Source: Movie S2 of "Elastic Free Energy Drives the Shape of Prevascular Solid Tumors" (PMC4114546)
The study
The authors embed cancer cells or pre-made tumor spheroids in agarose, a gel that is biochemically inert to cell attachment, so that tumor and gel interact only mechanically. They follow tumor size and shape in gels of different stiffness and compare them with computer models.

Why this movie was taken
To follow one individually embedded tumor over time. The cells are LS174T human colon adenocarcinoma; the spheroid was made beforehand by the hanging drop method and injected into the agarose before it gelled. The agarose concentration for this movie is not stated. Single panel, phase contrast, no fluorescent marker; each image is a two-dimensional projection of the tumor from one viewing direction. Images were generally taken every 48 h; the printed clock runs from 0 to 30 days over 15 frames. Scale bar 500 µm. The image can fill only part of the black canvas, so use the scale bar to compare sizes.

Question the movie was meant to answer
How do the size and the projected outline of a single embedded tumor develop over time in the gel?

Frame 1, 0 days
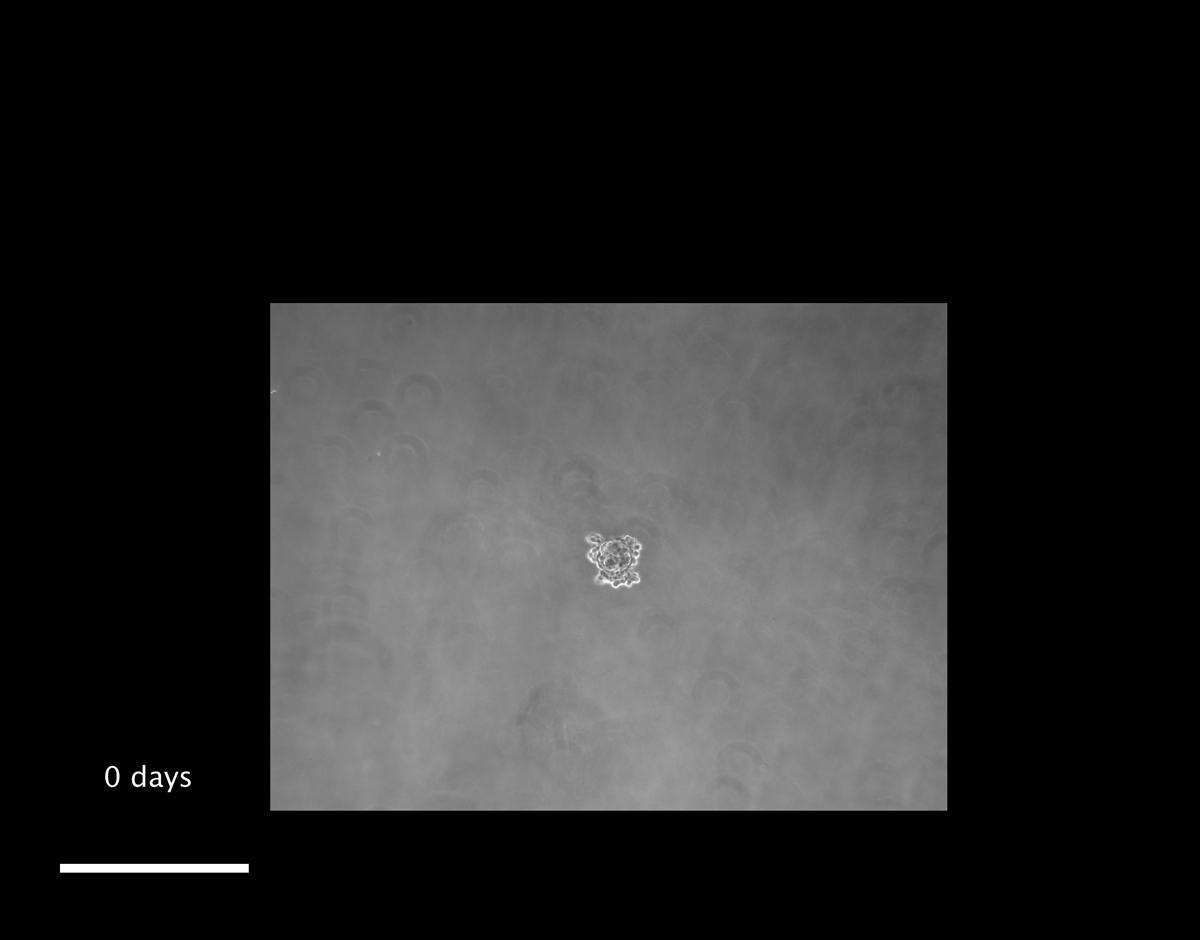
The system is a small aggregate of LS174T colon adenocarcinoma cells enclosed in agarose, a porous polysaccharide network. LS174T cells express E-cadherin (PMC2363198) and probably hold together through it, while agarose offers integrins nothing to grip and mammalian cells do not digest it. Nutrients and oxygen can diffuse in, but the tumor can make room for new cells only by deforming or cracking the gel. Each division should therefore load the surrounding network, whose elastic resistance pushes back on the tumor. The experiment asks how proliferation against this purely mechanical confinement sets the tumor's size and whether its outline stays round or becomes elongated.

At day 0 the tumor is about 150 µm across, probably a hundred or more cells. It has a compact, roughly round core of about 90 µm, where cells are packed closely, and clumps of rounded, phase-bright cells protrude from it, mainly at its corners. The cells in these clumps are probably loosely attached, either incompletely compacted in the hanging drop or disturbed during injection; they are unlikely to be invading, since the gel has only just set around them. At this size, oxygen probably reaches every cell, so growth should not yet be diffusion-limited. The starting outline is thus irregular but has no strong long axis.

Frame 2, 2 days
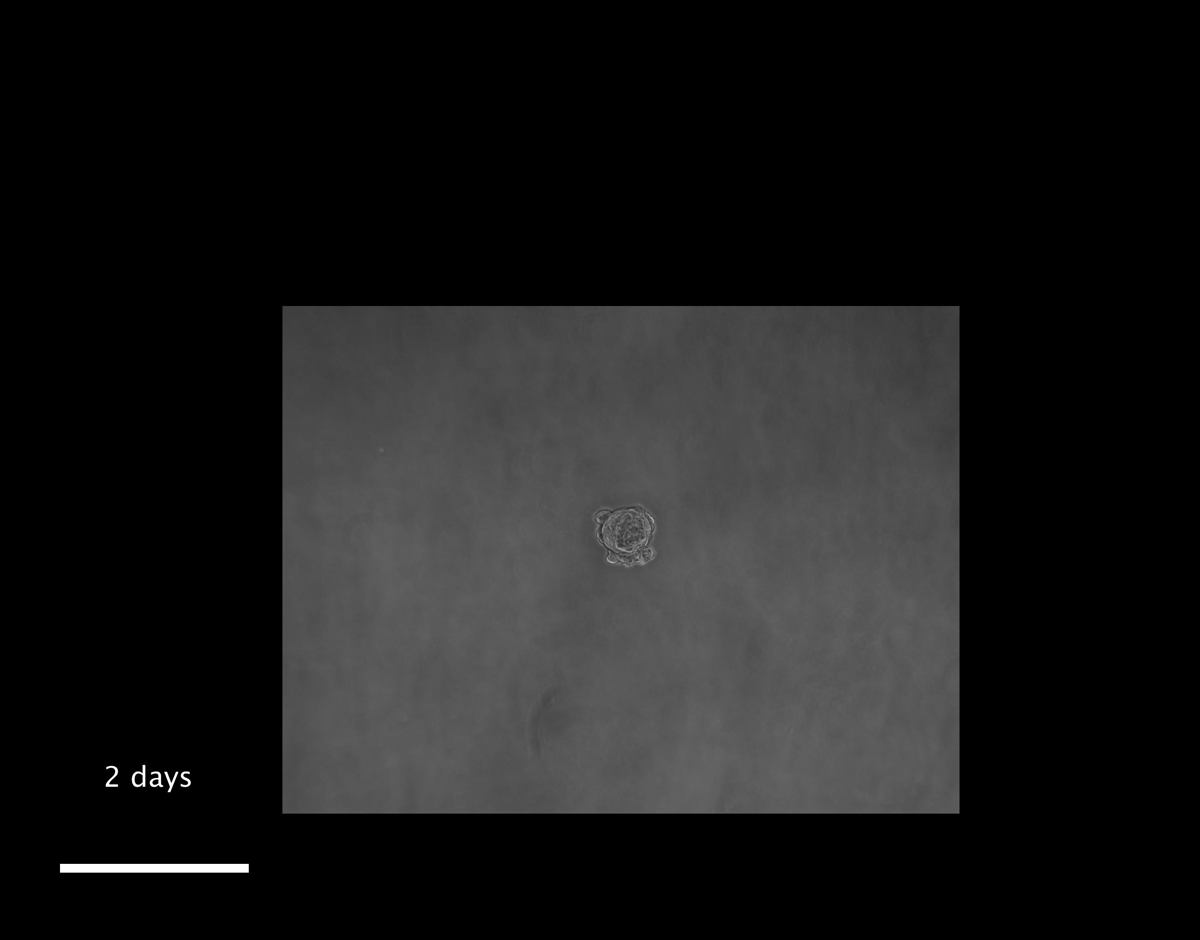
The tumor is consolidating more than it is spreading. Its compact core widens from about 90 to roughly 125 µm, while its full extent rises only from about 150 to 160–170 µm. If the core is roughly spherical, its volume has grown about two and a half times. Division probably supplies part of this gain, but the core may also have taken in peripheral cells, so the change cannot be read as pure proliferation.

The loose clumps have become fewer, smoother lobes, mainly one at a corner and a band along one side, and the gaps between them and the core have partly closed. Cadherin junctions and cortical tension would pull neighboring cells together this way, and new cells could fill the same spaces before having to push back much gel. The weaker bright edges fit tighter cell contact, although focus and illumination also differ. The outline is rounder, but its surviving lobes still trace the starting geometry, and no elongation has emerged.

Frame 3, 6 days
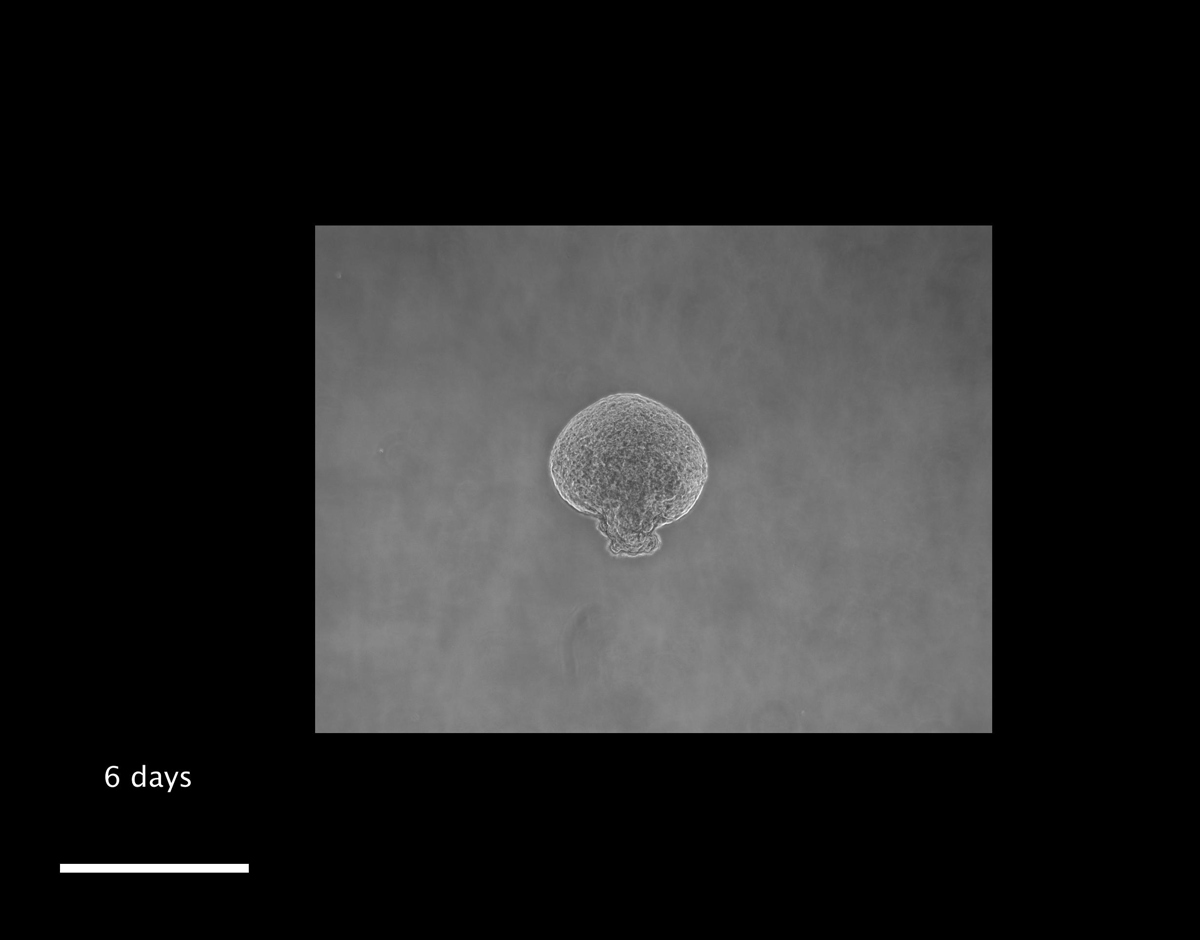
The tumor has switched from filling in its own gaps to displacing gel, and it does so mainly on one side. A smooth-edged body about 420 by 350 µm now extends from a stub roughly 150 µm wide. A gel-fixed speck places the stub at the original tumor site, and its lobed free edge resembles the earlier peripheral band. The stub is therefore probably the old cavity, still confined, with new tissue escaping opposite that band.

Proliferating cells probably pushed open a local weakness or crack, perhaps one left by injection; once open, it would offer less resistance than intact gel. The smooth, cohesive front favors collective pushing over single-cell invasion.

Projected area has risen about sixfold. Fine texture remains visible throughout, darkest near the neck and paler toward most of the rim, suggesting a flattened, lens-like body. Volume growth may thus be much less than the roughly 13-fold a sphere would imply. The outline is polarized, though overall length and width are nearly equal.

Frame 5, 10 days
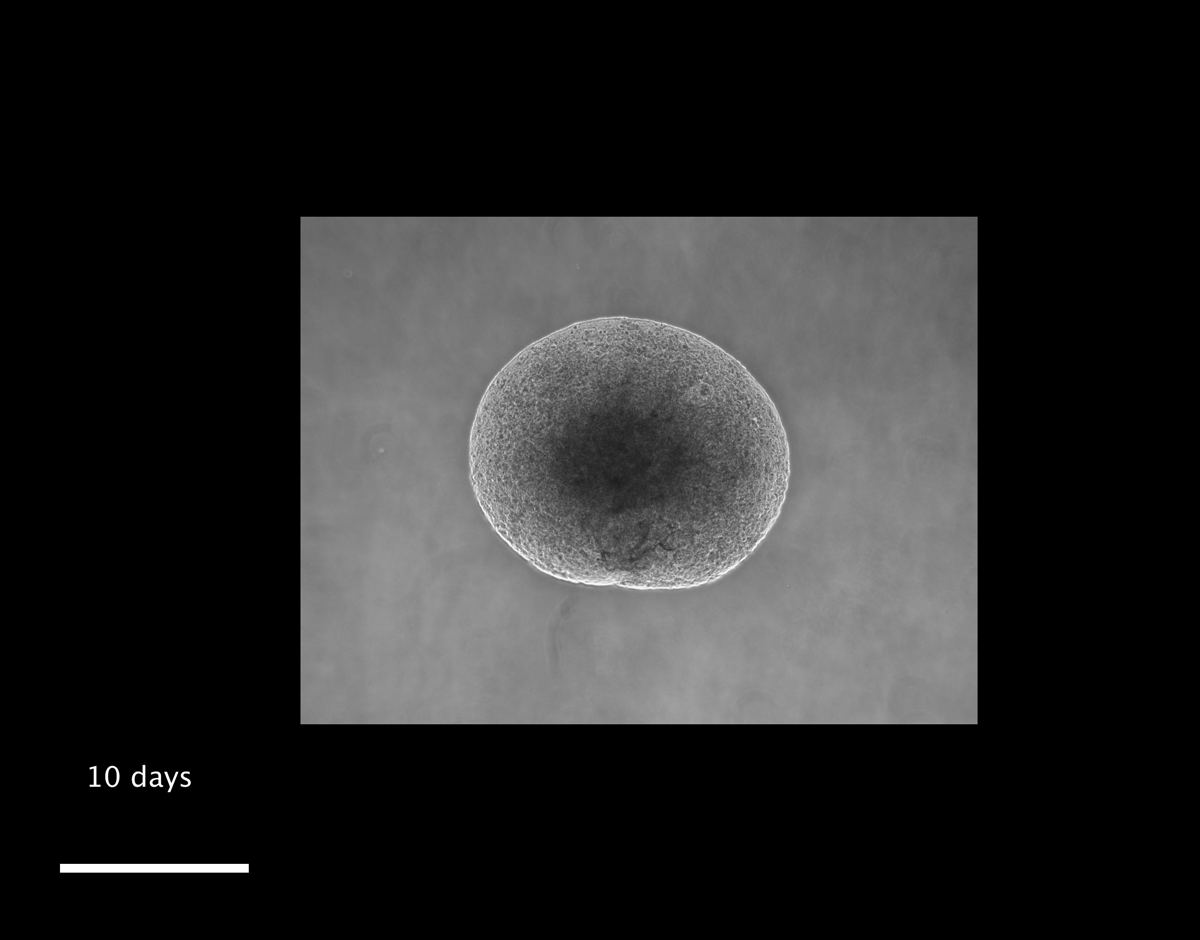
Proliferation is now expanding the tumor on every side, in place of the one-sided escape at day 6. Measured against a gel-fixed speck, the main body has advanced roughly 200 µm on each side. It spread back around the stub, which shortened at the margin and then disappeared into the projected outline, leaving a shallow notch and creases nearby. Whether tissue engulfed the stub or merely overlies it cannot be told from one view.

The tumor measures about 850 by 720 µm. Its projected area doubled by day 8 and rose about 1.8-fold by day 10, so growth is at most starting to slow. The front has closed about half the gap to the speck, yet the speck has kept its distance from a second one farther off. This hints that the gel is opening ahead of cohesive tissue more than being shoved outward in the plane of view, though the specks may lie at another depth. A modest long axis has appeared, across the original escape direction.

A dark center about 300 µm wide has emerged, mostly after day 8. The tumor has probably thickened there, making it less lens-like than before. Oxygen typically penetrates only 100–200 µm into dense tumor tissue, so hypoxia or necrosis could contribute, but phase contrast cannot distinguish them from thickness.

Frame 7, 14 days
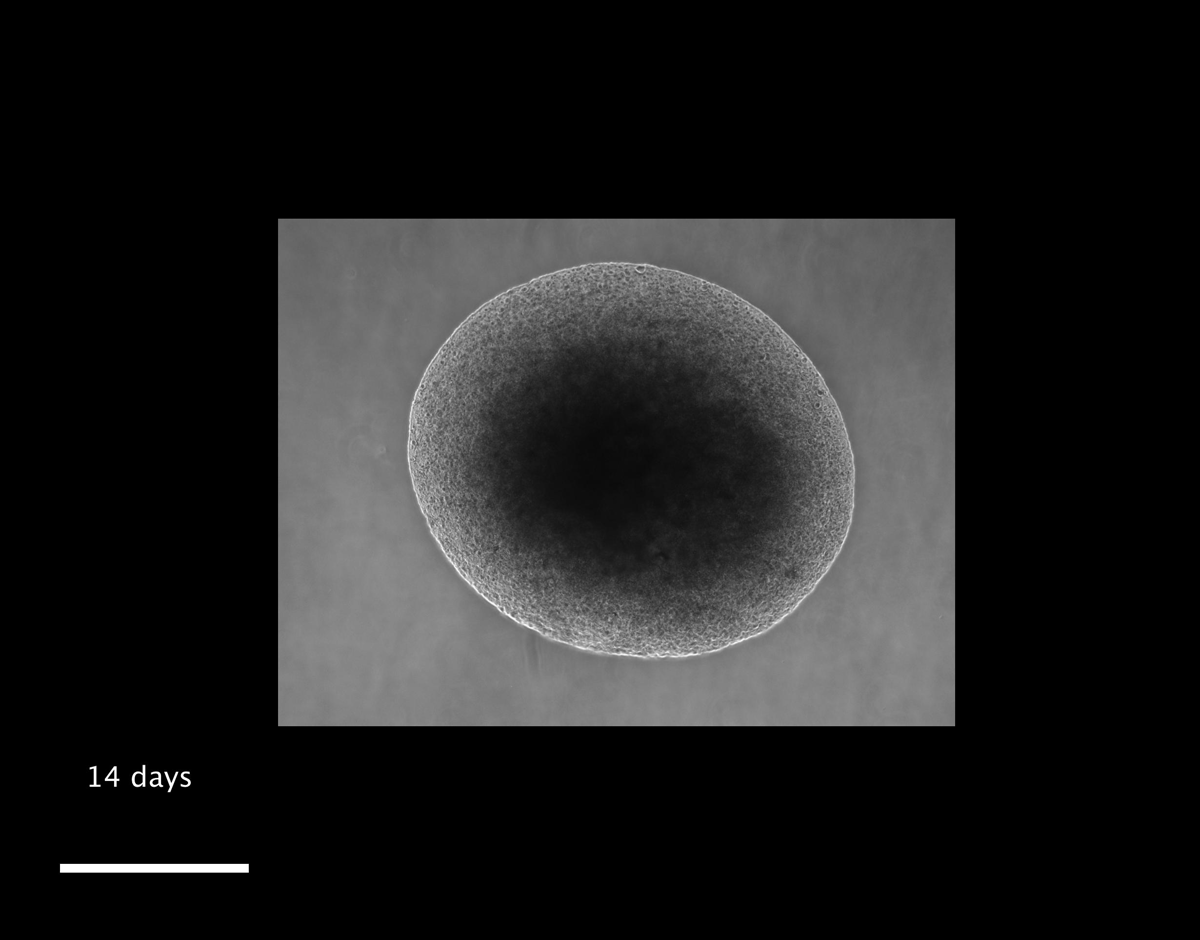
The tumor is still growing fast on all sides, but its projected area no longer doubles every two days. Area rises about 1.4-fold by day 12 and again by day 14, when the body measures about 1,190 by 1,050 µm. Mean diameter gains a steady 80 µm or so per day, as expected if most expansion comes from a proliferating rim of fixed depth. Gel resistance or growth in thickness could also slow area growth.

The speck in the front's path now lies only about 60 µm from the edge, down from about 220 µm at day 10, and has shifted less than 10 µm relative to the farther one. Tissue entering an opening crack would advance this way. Both specks have blurred, however, so they may sit at, or have moved to, another depth.

The dark center has spread to about 800 µm, inside a paler rim roughly 150–200 µm wide. Such a rim matches typical oxygen penetration, so a starved core is increasingly plausible. The tissue has probably thickened too, hiding the old creases, and a thick rounded body alone would look paler at its edge.

Growth has erased the notch, so the starting geometry no longer marks the edge. No cells visibly break away, in keeping with cohesive advance. The modest long axis persists at a ratio near 1.15 without strengthening, so expansion is nearly proportional in all projected directions.

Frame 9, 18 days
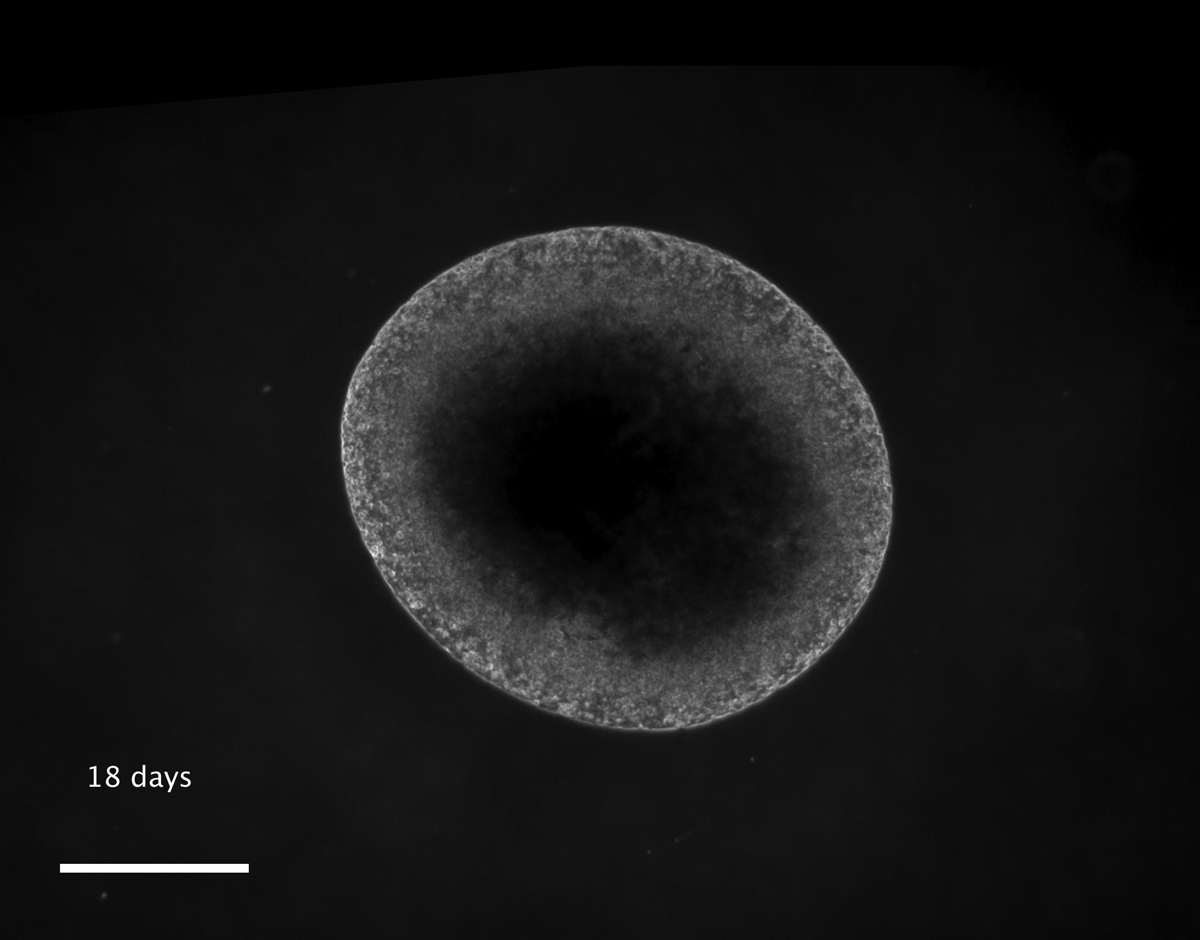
The tumor keeps widening on all sides, probably by splitting the agarose more than by shoving it outward. The speck that lay about 60 µm off one flank at day 14 now falls inside the outline. The front has come about 150 µm nearer to a second speck, yet that speck and a third have kept their spacing of about 380 µm to within about 1% since day 12. Agarose around other growing tumor spheroids can fail in flat cracks, and spheroids inside them become flattened (PMC2645686). Depth is unseen here, so the specks may lie above or below the front.

The tumor now measures about 1,460 by 1,340 µm. Mean diameter rose by roughly 80 µm per day until day 16 and then by nearer 60, while projected area grew about 1.3-fold and then 1.2-fold. Rising gel resistance, a thinner proliferating layer or loss of dying core cells could slow expansion, but this single slower interval coincides with a change to a wider field of view and cannot establish slowing.

The dark center has widened to about 1,100 by 850 µm, leaving a paler rim of some 170–250 µm. A diffusion-limited shell around a starved core remains plausible, alongside sheer thickness. The outer 100 µm or so now looks coarsely granular, perhaps from rounded or less tightly packed cells, though changed illumination may exaggerate this and shifts the apparent core boundary.

The smooth edge releases no visible cells, and the long axis stays near a ratio of 1.15.

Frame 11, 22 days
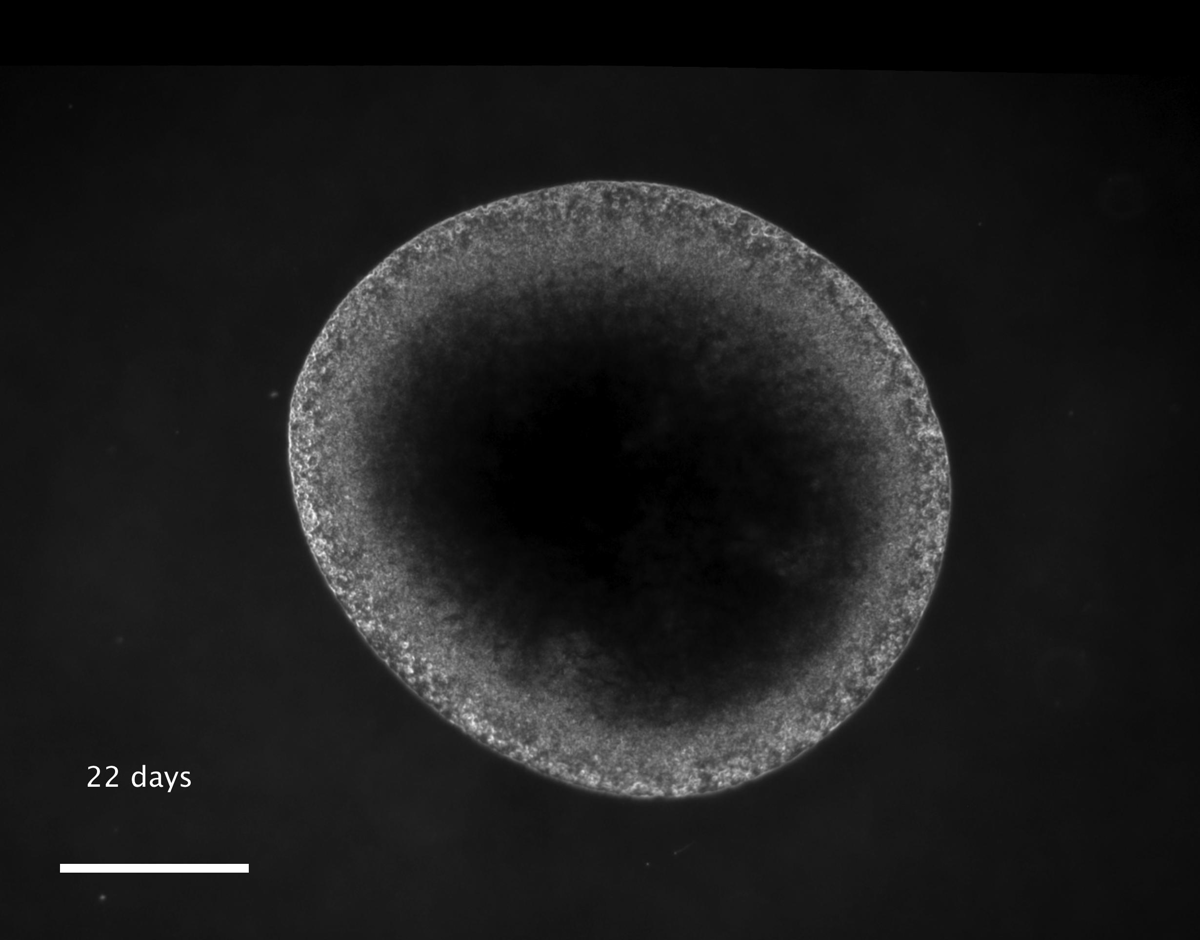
The tumor is still widening steadily, with further signs that it splits the agarose rather than pushing it radially outward. A speck beside the tumor, about 200 µm from the edge at day 18, is now only about 40 µm away. It has moved no more than a few micrometers against other specks once slight image rotation is allowed for, and another speck, about 115 µm off the front at day 18, now falls inside the outline. A crack opening across the line of sight would let tissue advance this way, though the specks may simply lie at another depth.

The tumor spans about 1,750 by 1,630 µm. Mean diameter gained roughly 70–75 µm per day in both two-day steps, so the slower interval before day 18 has not become a trend. The dark center has grown to about 1,300 by 1,150 µm while the rim stays near 200–270 µm, which again fits proliferation confined to an oxygenated shell, although thickness could also darken the center. The granular outer band persists, and the smooth, mildly elongated edge sheds no visible cells.

